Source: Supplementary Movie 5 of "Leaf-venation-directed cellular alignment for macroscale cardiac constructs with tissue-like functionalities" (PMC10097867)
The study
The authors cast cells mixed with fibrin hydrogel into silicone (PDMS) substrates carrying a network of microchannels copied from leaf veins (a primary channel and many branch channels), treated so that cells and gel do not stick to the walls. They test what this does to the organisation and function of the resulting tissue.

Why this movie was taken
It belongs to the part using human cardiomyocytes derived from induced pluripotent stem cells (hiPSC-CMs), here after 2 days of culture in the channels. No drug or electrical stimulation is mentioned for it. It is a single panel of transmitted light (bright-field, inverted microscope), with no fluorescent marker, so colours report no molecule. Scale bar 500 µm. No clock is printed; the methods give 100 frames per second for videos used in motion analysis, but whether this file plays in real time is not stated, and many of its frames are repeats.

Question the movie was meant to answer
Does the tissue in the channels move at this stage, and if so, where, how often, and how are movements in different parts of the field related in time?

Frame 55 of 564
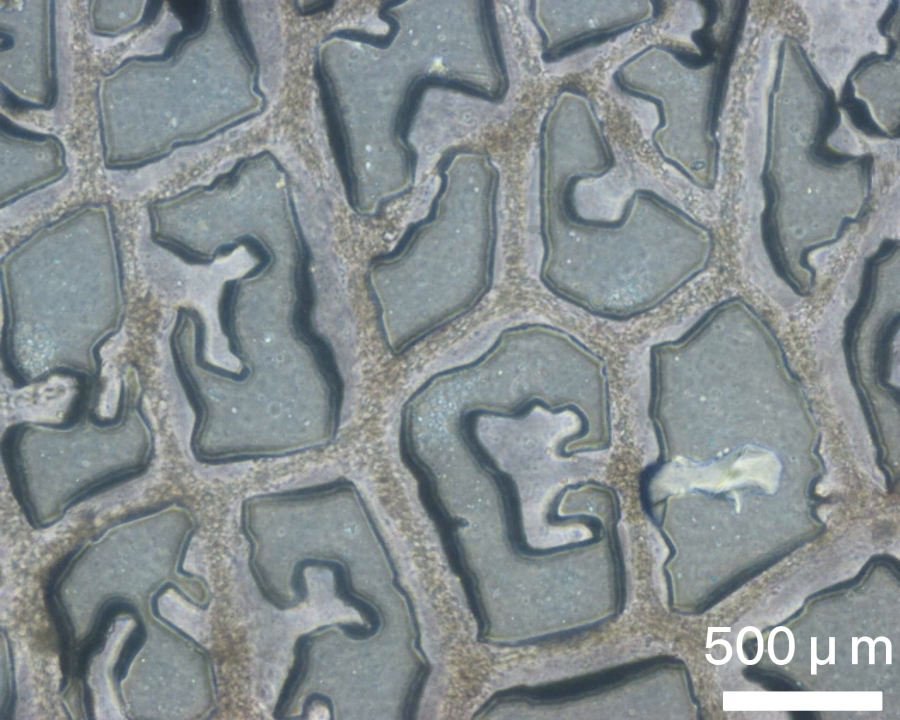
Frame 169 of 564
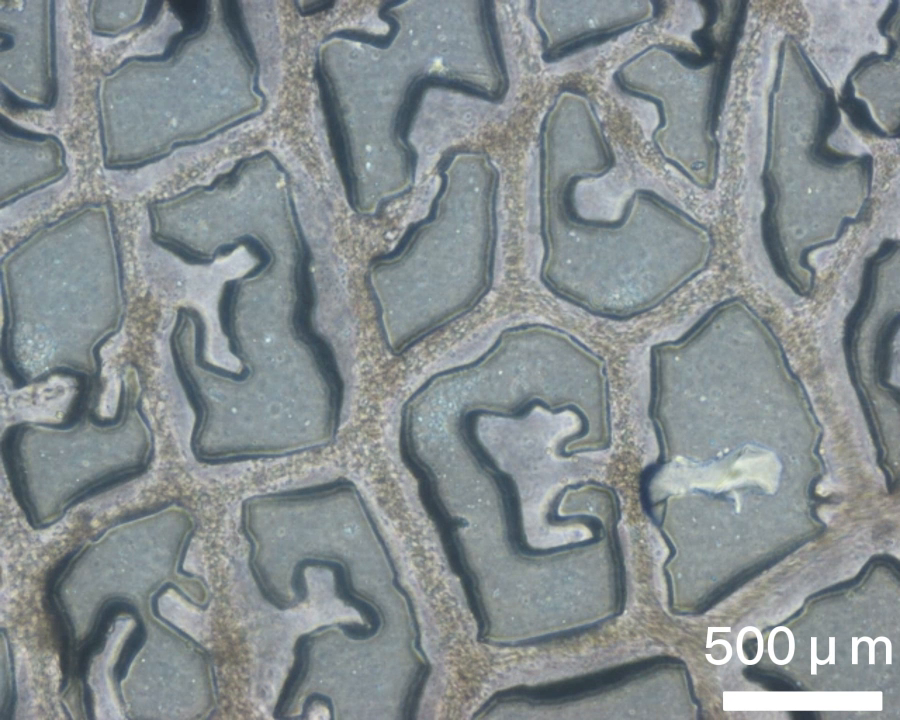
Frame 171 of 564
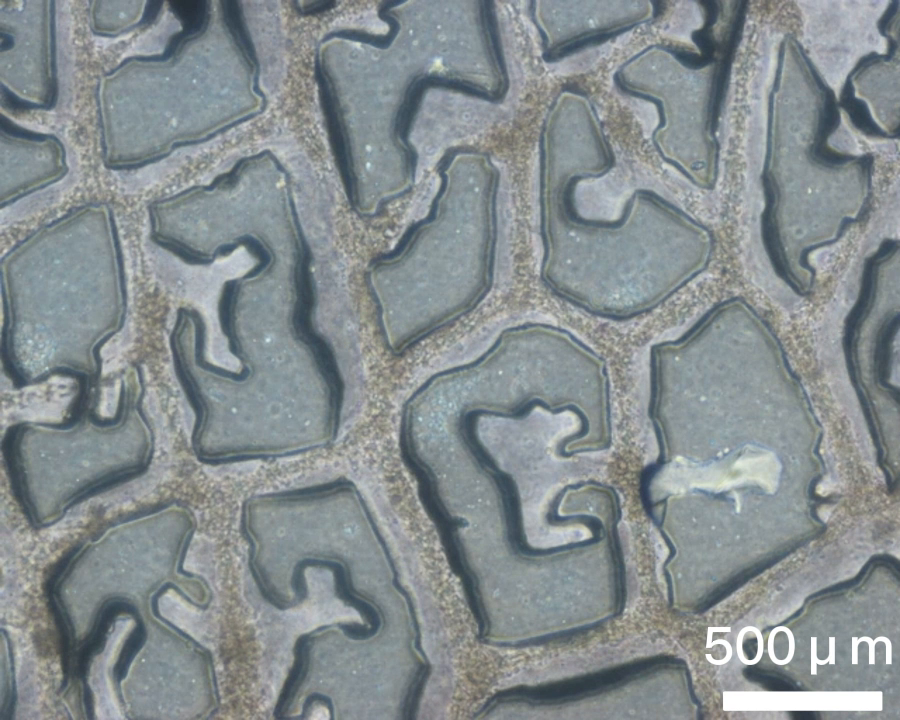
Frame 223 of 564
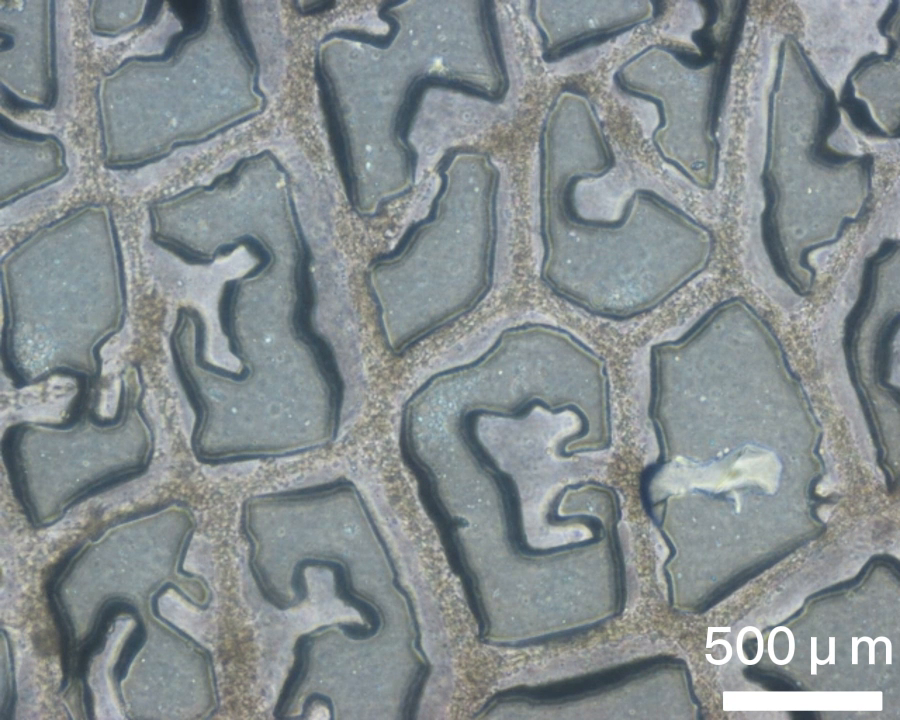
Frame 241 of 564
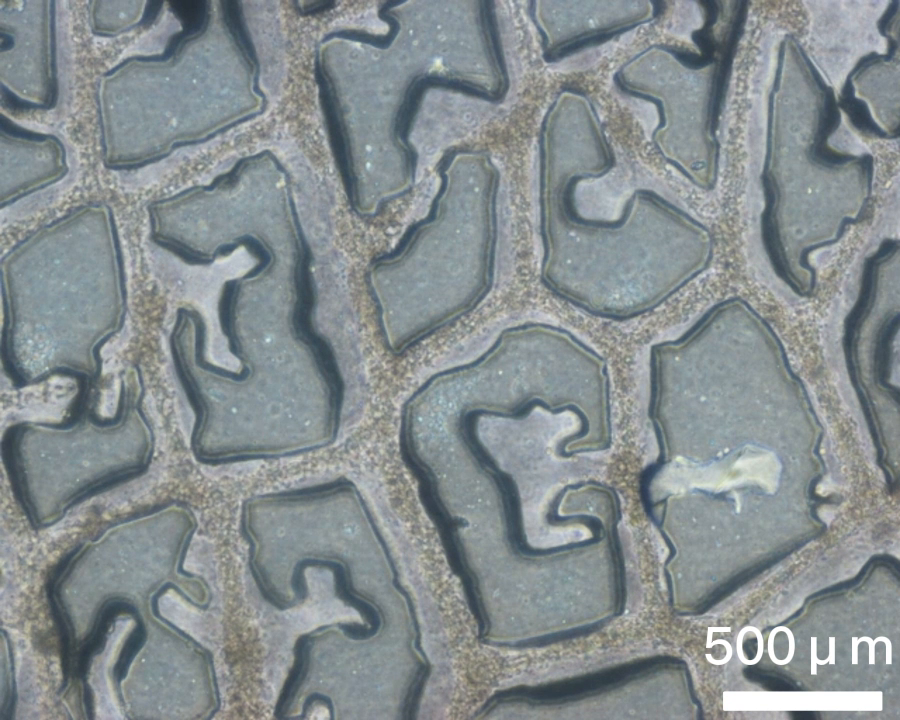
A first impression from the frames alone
One contraction per cycle crosses the day-2 net from left to right in a repeated order, without reported pacing. Frames: eleven beats, each involving both sides one-to-one. The crossing leads in nearly every beat (for example left displaced and right still at rest at frames 209, 264, 319 and 476-483; right displaced as left returns at 216, 267-275, 323 and 484). No strand beats alone in the pauses. Knowledge: independent pacemaker patches should drift in relative phase, and a passively dragged strand should start and finish with its puller. Inference: one source at or beyond the left side drives the field, probably through coupled cells, as early as day 2. Mechanical triggering of each strand by its neighbour remains possible.

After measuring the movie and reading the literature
Beat crosses day-2 heart net; one corner twitches extra
In a two-day-old net of human stem-cell heart muscle, each of ten measured beats began at the left edge and reached the far right about seven to nine movie frames later, but in three of ten pauses the lower-right corner was also tugged while the left side was at rest.

What cannot be tested comes first: there is no calcium, voltage, contraction block or strand cut for this tissue, so electrical conduction and pacemaker identity are inferred from motion in one movie of one tissue.

The finding says that each contraction crosses this day-2 human cardiac net from left to right in a fixed order, that no strand beats alone, and that one source drives the field. The order holds; the other two parts need narrowing.

I compared each tissue tile with its own resting appearance. The file has 564 frames but about 126 distinct images, and the field refreshes together, so relative order is safe though coarse. In 10 of 10 complete beats the left-edge strand starts before the far right, by 7-9 frames on average. At a stricter threshold it is 9 of 10 with one tie, and there are no reversals. The lag is constant only to within about two frames. The right is not merely dragged: when the left crossing has shifted 6.5 pixels the far right has moved 0.2, and it later makes its own 11-pixel movement.

The pauses are not silent. The lower-right strands shift by up to 4 pixels (13 um), opposite to their main-beat motion, in 4 of 10 pauses. A fifth pause has a partial residue and five have none. The left is at rest in three of the four; in the fourth the left edge starts within about a frame. The shift grows steadily toward the bottom border, so the visible strand is being stretched by a source at or below that border. The left rhythm shows no reset.

Best reading: a spontaneous source at or beyond the left edge launches a wave through coupled tissue, and a second source outside the lower border pulls that corner in some pauses. Whether that second source is autonomous or answers late to about every second beat is undecided; five events fit neither a strict clock nor a strict delay. Mechanical triggering and phase-locked oscillators also remain. If 50-60 beats per minute applies, the apparent speed is about 1-2 cm/s.

The paper describes this movie as coherent, synchronous contraction. Fig. 5d,e seem to map this field by vectors and mean velocity, without order or the exception; Supplementary Fig. 6 is structural. No other movie shows this tissue.

Secondary and independent contraction origins in beating cultures (PMC6895104) and unidirectional spontaneous spread in hiPSC-CM sheets (PMC7511828) are known. This is an ordinary new case: here 'synchronous' means an ordered wave, with one corner not explained by it.

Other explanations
1. Codec or repeated-frame artefact: about 2%. Shared refresh frames, still walls.
2. Passive dragging as the whole cause of right-side motion: about 4%. Explains the early 0.2-0.7 px shifts, not the later larger movements.
3. Mechanical triggering strand by strand: about 10%. Same order; not separable here.
4. Several oscillators locked at a fixed lag: about 10%. Not excluded by motion alone.
5. For the extra pull, late, re-entrant or 2:1 response of off-field tissue to the same rhythm: about 45%. FOR: the pulls fall before beats 2, 4, (6), 9, 11, mostly every second beat, 23-41 frames after the local main onset. AGAINST: that delay varies and the alternation breaks between beats 6 and 9.
6. For the extra pull, autonomous patch: about 40%. FOR: phase varies (1 to 20 frames before the next left onset). AGAINST: intervals 97, about 106, about 175, 105 fit no rigid clock; only 4-5 events.
7. For the extra pull, tracking or scale-bar error: about 2%. Two text-free strands, block tracking and optical flow agree; the same measure reads near zero in other pauses.

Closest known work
Nearest: PMC6895104 (opened). Image correlation of beating cardiomyocyte tissue finds primary, secondary and tertiary contraction origins, propagation between them and small independently beating regions. Same kind of result as both halves here. Left as new: only the instance, a cast, branching hiPSC-CM net at day 2 with the order repeated in 10 of 10 beats.
- PMC7511828 (opened): hiPSC-CM sheets, field potential plus motion vectors; spontaneous excitation spreads one way from one region, contraction starts at multiple sites. Differs: 44-70-day cells, flat sheet, 0.19-0.23 m/s.
- PMC4452796 (opened): rat monolayers; PDMS favours unstable, multiple activation sites. Differs: species, geometry.
- PMC5940117 (opened): net-shaped hPSC-CMs; motion amplitude and velocity, no activation order in the passages read.
- PMC517946 (abstract only): rat myocytes joined through microchannels synchronise.
- PMC3197640 (abstract only): fibrin human EHT, coherent contraction 5-10 days after casting.

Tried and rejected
- Single-reference difference trace: saturates, hides phase; replaced by rest-template correlation and tracking.
- Patch overlapping the scale-bar text: locked on static text, gave a false zero; replaced by text-free strands.
- Negative latencies at lower right in beats 9 and 11: the separate pre-beat pull, not reversals of the main wave.
- My first description of the lower-right strand as 'contracting': rejected after the strain profile, which shows it being stretched toward the bottom border.
- Counting the pull at 414-418 as alone: rejected, the left edge starts within about a frame.
- Rigid independent clock for the pulls: intervals do not fit.
- Rat calcium movies as replicates: different species, age, signal.
- A whole-movie flow run returned no output; replaced by the ten-pause check.

